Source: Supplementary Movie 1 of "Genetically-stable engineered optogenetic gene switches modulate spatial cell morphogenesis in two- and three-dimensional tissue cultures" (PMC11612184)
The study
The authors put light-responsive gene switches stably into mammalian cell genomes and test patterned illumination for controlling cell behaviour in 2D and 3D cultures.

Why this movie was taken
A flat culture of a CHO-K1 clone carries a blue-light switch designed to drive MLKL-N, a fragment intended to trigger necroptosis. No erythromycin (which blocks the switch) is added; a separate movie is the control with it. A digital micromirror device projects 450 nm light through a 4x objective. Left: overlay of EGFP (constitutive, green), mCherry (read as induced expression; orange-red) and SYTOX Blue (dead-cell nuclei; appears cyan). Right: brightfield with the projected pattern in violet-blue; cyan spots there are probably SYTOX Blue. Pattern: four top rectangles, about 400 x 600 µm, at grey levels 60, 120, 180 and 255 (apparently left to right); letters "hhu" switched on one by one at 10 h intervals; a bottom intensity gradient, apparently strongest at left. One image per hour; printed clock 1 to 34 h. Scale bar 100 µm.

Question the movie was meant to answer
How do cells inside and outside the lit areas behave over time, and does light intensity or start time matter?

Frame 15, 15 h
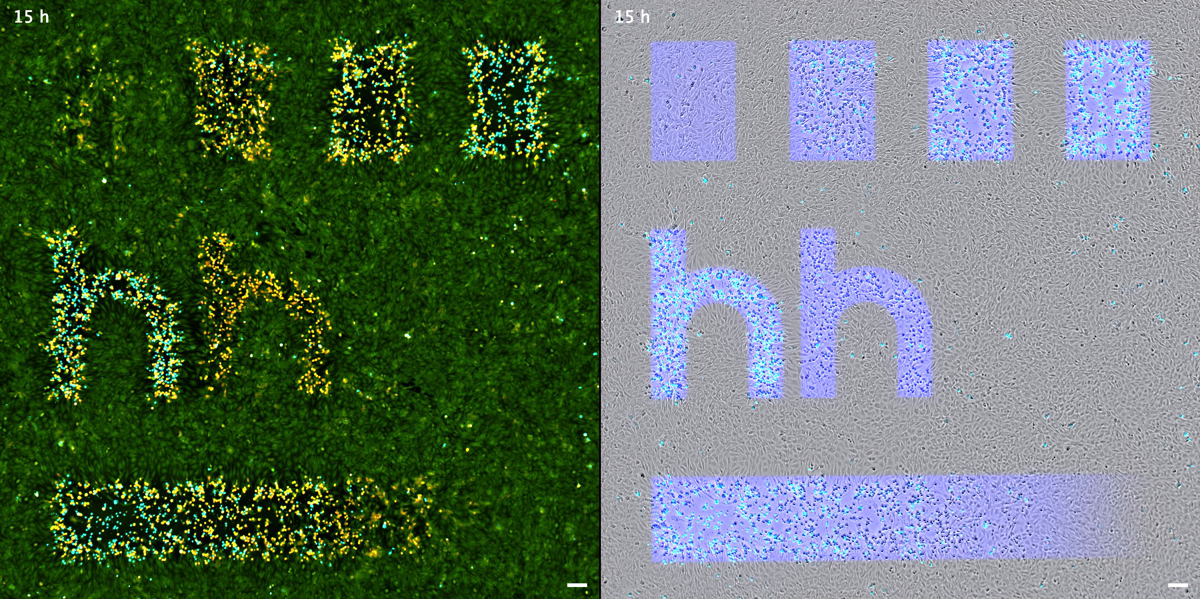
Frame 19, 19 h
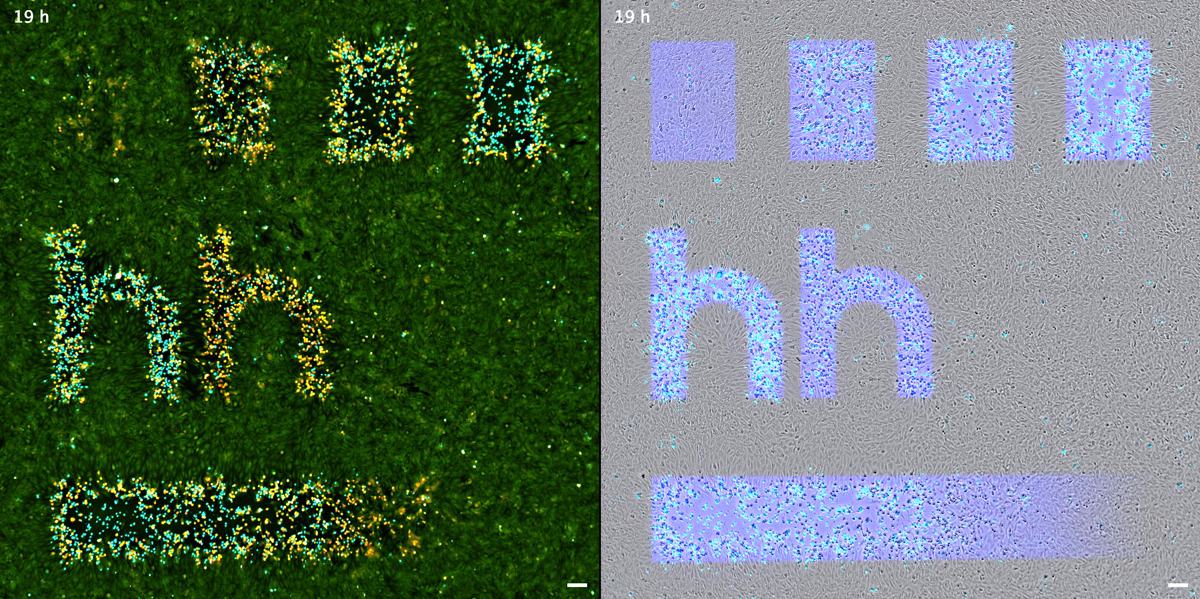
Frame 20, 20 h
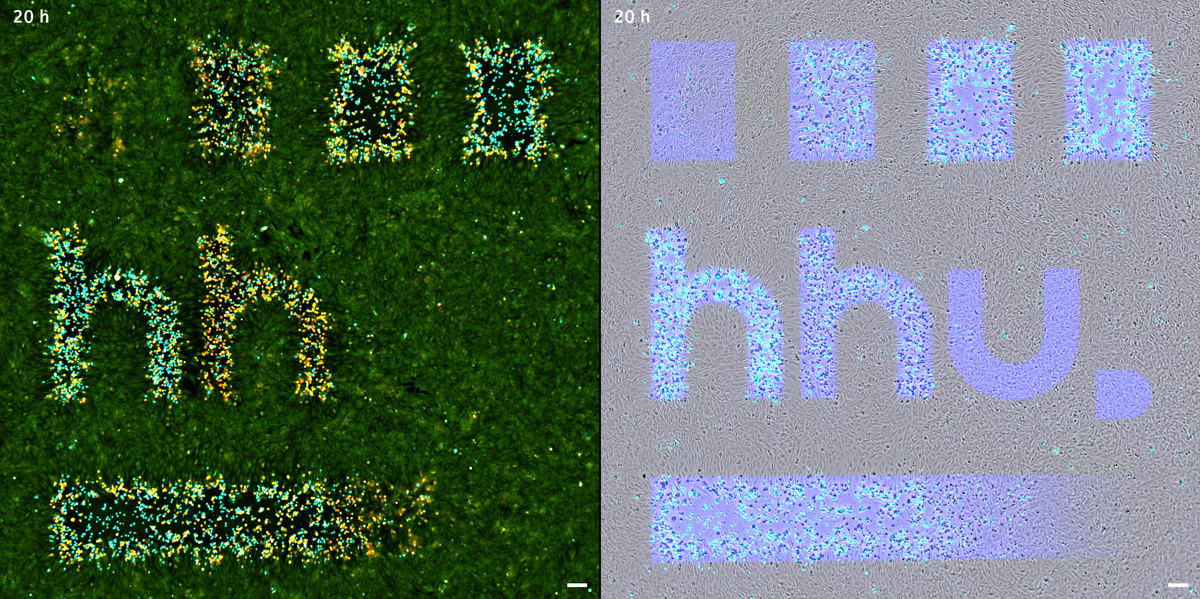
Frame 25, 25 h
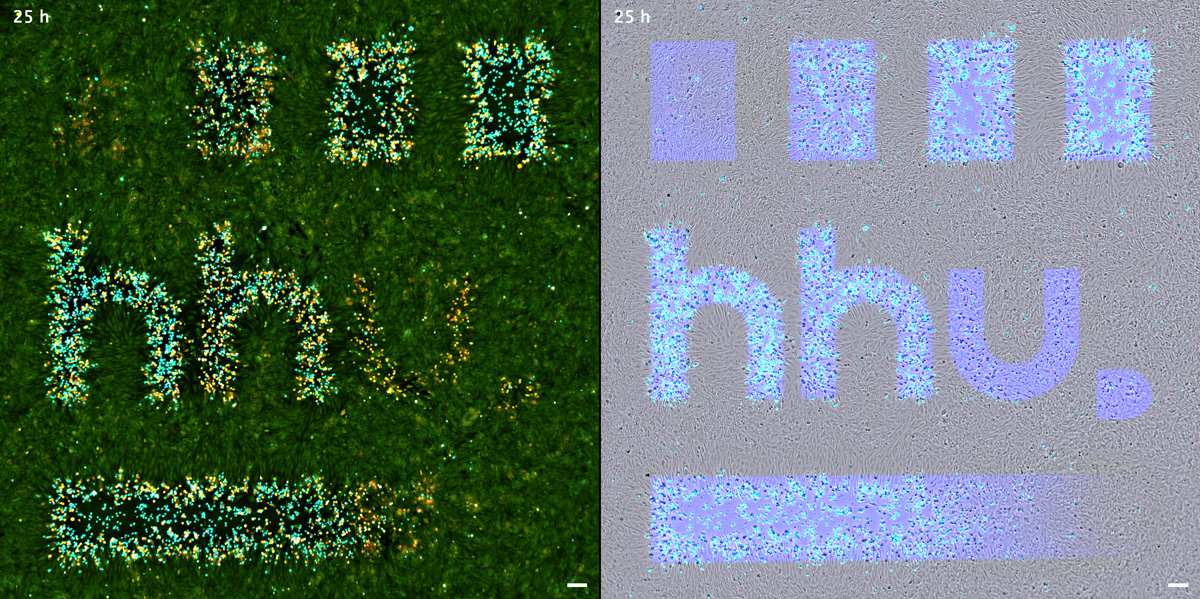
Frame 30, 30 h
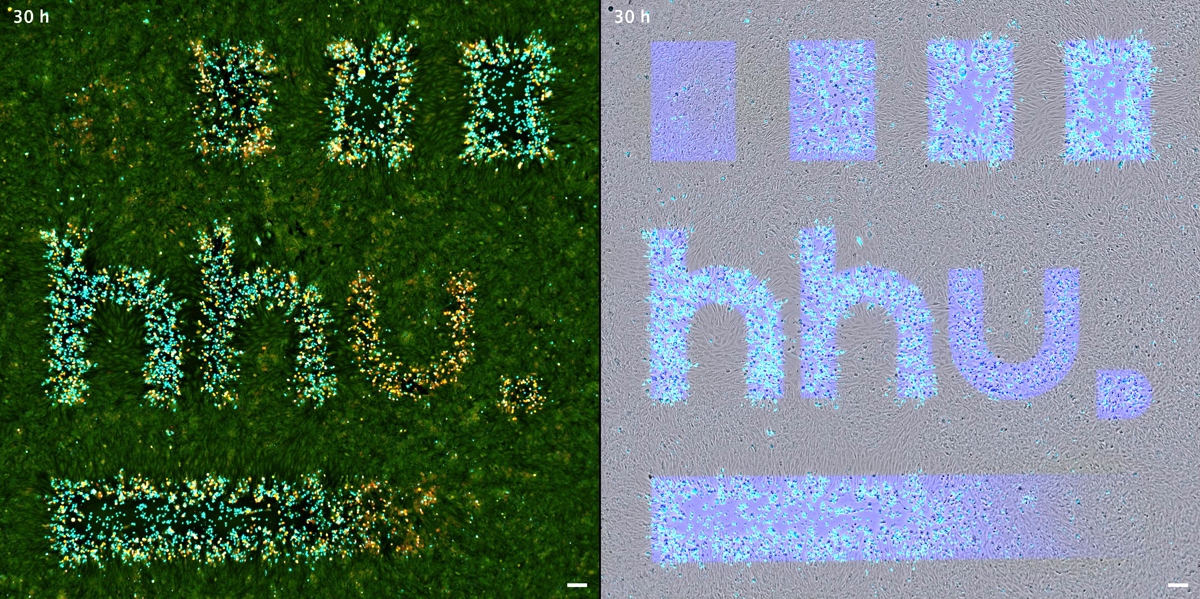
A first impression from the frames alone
Low-dose cells may respond and then partly recover while the light stays on. Seen: patchy mCherry-bright cells appear in the dimmest rectangle at about 12-15 h and are fainter or fewer by 25-30 h. In the gradient tail, rounded dark cells are common at about 16-19 h, but by 27-34 h much of that zone again looks like elongated, spread cells beyond the dye-rich part. Few tail cells had become dye-positive, so not all responders obviously died. Inference: a weakly induced cell may repair or turn over MLKL-N and respread, low responders may be selected or outgrow, or fresh unlit cells may move in. A sub-lethal, reversible state under constant light would differ from a simple delay in killing. Detachment of rounded cells or drift in light output could give the same picture.

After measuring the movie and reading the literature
Rounded tail cells mostly die late, not recover
In the fading end of the light bar, 14 to 18 of 20 rounded responding cells followed from 16 h later met a dead-cell signal, so the loss of rounded cells there is mostly delayed death; recovery could not be shown, and in the dimmest rectangle most fates stay unresolved.

What could not be tested comes first. Recovery needs the same cell seen to round, stay intact and spread again. At one frame per hour and about 4.8 µm per pixel this cannot be secured, there is no membrane-damage marker, and the light was not logged.

What is seen: weak light switches cells on late and in patches. In the grey-60 rectangle mCherry area climbs from 4% at 10 h to 17.5% at 17 h. Blob number and mean brightness dip at 25-30 h and largely return by 34 h, while area does not fall; the brightest cells stay somewhat dimmer. Some of the change is yellow turning orange as EGFP dims.

In the gradient tail, rounded cells at x=400-440 fall from 71 to 32 per 10^4 pixels between 17 and 25 h while SYTOX spots rise from 17 to 60. Of 20 rounded mCherry cells followed from 16 h, 14 (strict linking) to 18 (loose) later meet SYTOX, against 24-27% for the same tracks displaced by 7-10 px. Starts at 13 and 19 h agree: 10-13 of 16 and 13-15 of 17. Strict linking loses 4-6 per start. So delayed death is the main fate of the tail cells counted, and the first reader's recovery is not needed there. Spread cells were between them all along.

The dim rectangle stays open. Only 14/34, 21/45 and 16/39 mCherry blobs meet SYTOX, above the 11-12% null, and 13-18 per start are lost. Some fade to ordinary green. But unlit and Movie 2 rounded cells are lost just as readily, so loss says nothing about recovery, for or against.

One confound: when the last letter comes on at 20 h, the recorded violet steps down in these weak zones in both movies, and the last letter kills more slowly. Less light, display scaling and culture density are not separable. It is not clearly the cause: mCherry rose in the outer tail and did not fall more in the dimmer half of the rectangle. 'Constant dose' is therefore not established.

With erythromycin the response is absent. Fig. 4C gives this clone a steep end-point survival curve, and Fig. 5B-C shows the weak zones without following cell fate. PMC9709077 already reports an MLKL expression threshold and about 9% recovery after weak light. What is left is a lead: mCherry patches without SYTOX lasting to 34 h.

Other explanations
(1) Rounding then respreading by MLKL repair or turnover: about 8%. FOR: lost tracks and fading dim blobs; known biology. AGAINST: no respreading followed in any of 16, 20 or 17 tail cells. Rounded cells in unlit areas and Movie 2 are also lost at once (28/28 low-mCherry unlit; 30/31 and 3/3 in Movie 2; median linked time 0 h), so a lost track is not a recovery. Equally, those losses probably include normal mitotic rounding, so the method cannot exclude quick respreading.

(2) Light fall or display rescale at 20 h: about 25% as contributor to the dim-rectangle dip. FOR: recorded violet steps at frame 20: main dim right half 69 to 62, tail x=440 70 to 55; Movie 2 tail 63 to 40, dim 67 to 59. The drop in brightest mCherry follows it. Letter u accumulates SYTOX more slowly than h and hh (20.0% against 31.5-31.6% at 14 h after switch-on) and its mCherry starts about an hour later, which could mean weaker light or a denser culture. AGAINST: within the rectangle the half that dimmed most did not lose more mCherry (2.5 to 3.7; other half 6.0 to 5.6), and x=440-480 mCherry rose 7.6 to 14.4%. Violet is near saturation.

(3) Bleaching or crowding: about 20% as contributor; unlit EGFP falls 62 to 53.

(4) Migration of unlit cells: about 15% as contributor. Inner-tail gaps shrink 6.1 to 1.6%, so something does fill space there; not tracked.

(5) Detachment: possible for lost tracks; untestable.

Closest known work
Nearest, PMC9709077 (opened): light-activated MLKL in HEK293T. Fate follows an expression threshold (97% die above, 98% PI-negative below), and about 9% of Annexin V-positive cells recover after sub-saturating light while 89% become PI-positive. Same: most affected cells die, some survive a weak dose. Different: minutes not hours, oligomerisation not induced transcription, and a membrane marker that makes recovery testable. Left as new here: only the long-lived SYTOX-free mCherry patches under constant light in CHO-K1, unresolved.
PMC7305196 (opened): plasma-membrane MLKL threshold for lysis; endogenous pathway.
PMC9622947 (opened, review): ESCRT-III delays death and cells can be 'resuscitated'.
PMC8438606 (opened at keywords): optogenetic necroptosis tools; passages returned show no recovery.
PMC11612157 (opened at keywords): sister paper on the projector; describes uniform projection and clonal variation in an apoptosis line.

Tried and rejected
First detector script printed nothing, discarded. Random-point null replaced by displaced tracks of equal duration. Grey 120 as positive control for fate is weak: nearly all tracks meet SYTOX but so do about 0.9 of random points. Pooled strict links (tail 39 SYTOX, 20 lost; dim 11 SYTOX, 16 lost) count cells more than once, so separate starts are given. Counting lost tracks as recoveries rejected. Light loss as sole cause not supported. Stage drift rejected.

